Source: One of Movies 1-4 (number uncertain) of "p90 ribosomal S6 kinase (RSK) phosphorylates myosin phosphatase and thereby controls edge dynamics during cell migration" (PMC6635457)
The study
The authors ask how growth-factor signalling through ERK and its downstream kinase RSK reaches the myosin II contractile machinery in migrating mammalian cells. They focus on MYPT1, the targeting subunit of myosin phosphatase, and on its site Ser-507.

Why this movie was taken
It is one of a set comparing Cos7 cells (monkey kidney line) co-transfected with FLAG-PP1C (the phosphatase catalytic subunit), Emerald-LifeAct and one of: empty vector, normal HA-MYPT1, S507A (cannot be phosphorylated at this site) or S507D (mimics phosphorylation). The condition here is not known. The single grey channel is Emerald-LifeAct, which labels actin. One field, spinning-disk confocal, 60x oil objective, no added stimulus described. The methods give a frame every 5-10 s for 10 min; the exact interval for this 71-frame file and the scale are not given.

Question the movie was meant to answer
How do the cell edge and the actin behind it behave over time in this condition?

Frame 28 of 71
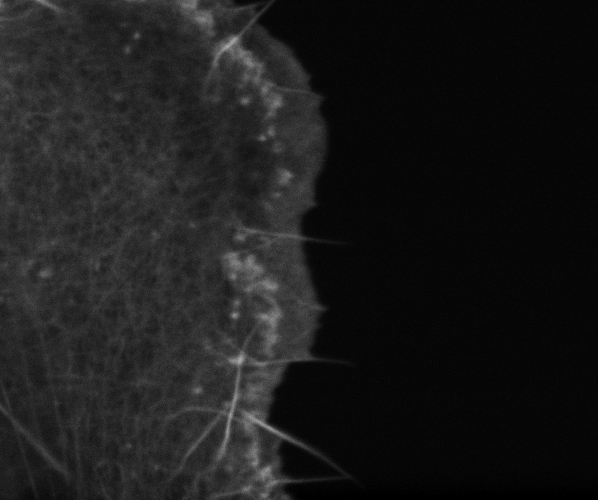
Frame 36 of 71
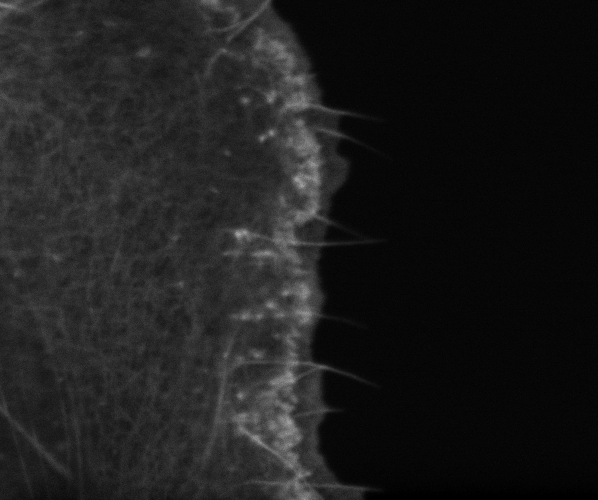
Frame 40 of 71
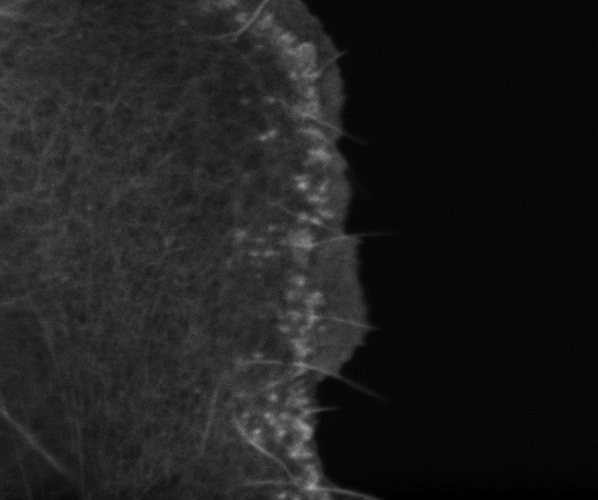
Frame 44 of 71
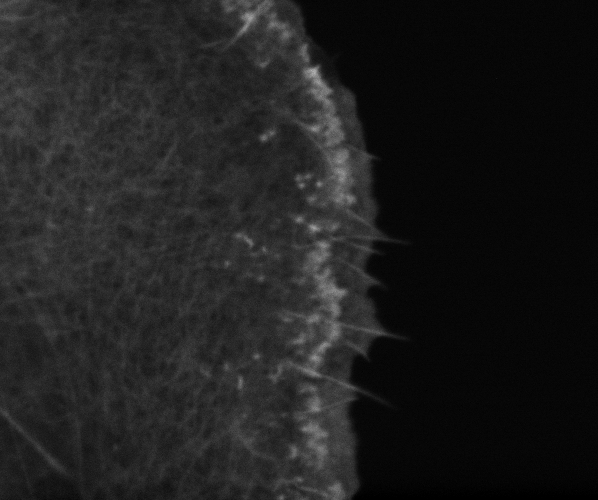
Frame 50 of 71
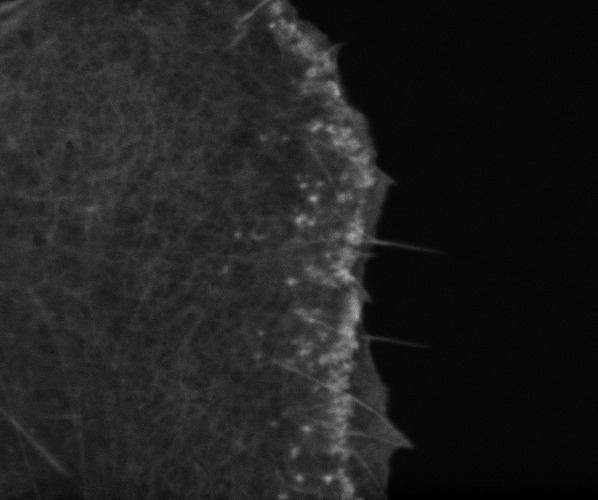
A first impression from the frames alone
Filopodial roots may be converted into edge-parallel arcs, twice in the same region. Seen: in frames 23-27 bundles meet at a node at a filopodium's base. In frames 28-31 one extends past the node as a curve, and by frames 33-37 the filopodium's root bends smoothly into this edge-parallel bundle, which drifts inward and fades by about frame 41. Later the lower filopodium swings onto the margin (54-57) and its external shaft disappears. A bundle near its embedded root then bends along the edge (61-65) and shifts inward (67-71). Known: filopodial bundles can become contractile arcs in other migrating cells. Inference: this cell may recycle filopodial actin into transverse bundles by bending the root and pulling it inward. The notes recorded the second filopodium's loss and the inner bundle separately, without linking them.

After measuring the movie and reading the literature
Swinging actin spike may join inner cable
At the edge of one crawling kidney cell, one of three thin actin spikes that we followed probably swung flat and became a cable lying along the edge, as already described in other cells, while a second only touched a separate cable for a while and a third was buried but never lay along the edge.

What cannot be settled comes first. With one actin channel and no depth, nobody can tell from these movies whether filopodial actin becomes a contractile arc; and in the better case the handover is hidden for three frames.

The first reader proposed that filopodial roots were twice bent into edge-parallel arcs. Of three filopodia followed in this region, one probably joined an edge-parallel bundle, one did not, and one ended as an oblique bundle.

Event 1 is not a conversion. A straight bundle parallel to the edge condenses within about one frame between two filopodial bases (contrast -4 to 45 between frames 25 and 26), in line with an older oblique bundle. It drifts inward at 1.7-1.9 px/frame and fades. The upper root does curve into it at frames 36-39, but the bundle is then ten frames old, and by frame 42 it lies at x=213 while the root is clear only from about x=245. Weak signal in between, and bright dots at frame 44, blur the separation.

A third filopodium tilts from about 20 to 36 degrees, is overrun by the lamellipodium and fades in place by frame 43, never becoming parallel to the edge.

Event 2 is the better candidate. The shaft swings from 45 to 15 degrees off vertical over frames 53-57 and is lost. From frame 61 a bundle of similar slope extends from the end of the embedded root with a visible bend, and its lower part is carried inward. That lower part is measurably brighter as a ridge than the same rows before (13-19 against 3-12); the upper part and bend are not (5-9 against 2-9), so they rest on the eye. It also lies 28 px inside the shaft's last position. A contrast test against random interior places was withdrawn because it also scored bright-band features before the bundle existed. The faint bundle at frames 57-61 is a separate one.

One of three other movies shows a clear case, a hooked filopodium swinging onto the margin and lying in an edge-parallel bundle; one is suggestive; one shows none in sampled frames.

The paper uses these movies for edge dynamics (Fig. 8; supplement text), and its Discussion cites the general idea. The process is established: lateral filopodia become myosin II-coated arcs in B16F1 cells, with some failing to convert (PMC2910478). Nothing is left as new beyond one probable example in Cos7 cells. No link to the MYPT1 condition can be made.

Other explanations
(a) Event 2 bundle forms independently beside the root. For: frames 58-60 gap, 28 px offset, other inner bundles form nearby (frames 57-61, event 1). Against: it starts at the root's end with a visible bend and the shaft's slope. 0.3.
(b) Filopodium folded above or below the cell, overlapping in projection. For: filopodia leave focus (a check frames 64-66; a check frames 7-13), and inward movement is faster than interior texture. Against: bundle sharp for about 10 frames. 0.15. Untested without z-stacks.
(c) Event 1 root is converted into the arc. For: smooth join at 36-39 and weak signal toward the bundle later. Against: timing and widening gap. 0.1.
(d) Event 1 bundle is the older oblique bundle lengthening. For: line below the site at frames 22-25. 0.15.
(e) Drift, splice or contrast artefact. Against: a check. <0.03.
(f) MYPT1 condition as cause: not testable; condition unknown, one movie per condition.

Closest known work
Nearest, opened: PMC2910478. In B16F1 melanoma cells lateral filopodia move along the lamellipodium, gain myosin II from a knob at the base, may merge, and become actin arcs that end up in the cell body; not all convert, and only myosin-associated ones do. Same: lateral swing, incorporation, inner arcs, mixed fate. Different: Cos7 cell, no myosin channel here. Left as new: nothing beyond one probable example in another cell line. It cites Nemethova, Auinger & Small 2008 JCB (filopodia contribute to contractile bundles in the lamella), not opened (a remembered id was not in the open collection). Search openings only, not opened: PMC8960877 (filopodia rotate and buckle), PMC4714978 (arc fusion and flow), PMC3718327 (stress-fibre subtypes), PMC4167401 (filopodial adhesions entering the lamellum).

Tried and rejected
The contrast-versus-random-interior test for event 2 (13-22 against a 95th percentile of 5) is withdrawn as evidence: the random places were away from the bright band, and the same search scored 10-20 at frames 56-60, before the bundle existed. Its angles after frame 64 follow the root, not the new arm, and are not used. A wide-window ridge tracker at y=385 jumped to the bright band and was replaced by a narrow one. A first ridge script failed and was rerun. Flow of interior texture is coarse (steps of 1/3 px/frame, correlation 0.45-0.52, measured further from the edge than the bundles), so 'faster than texture' may only reflect position. Lower-left registration was inconsistent and not used. Not run: z-position, myosin or fascin imaging and photoconversion (impossible here), and a full count of filopodium fates in all movies.

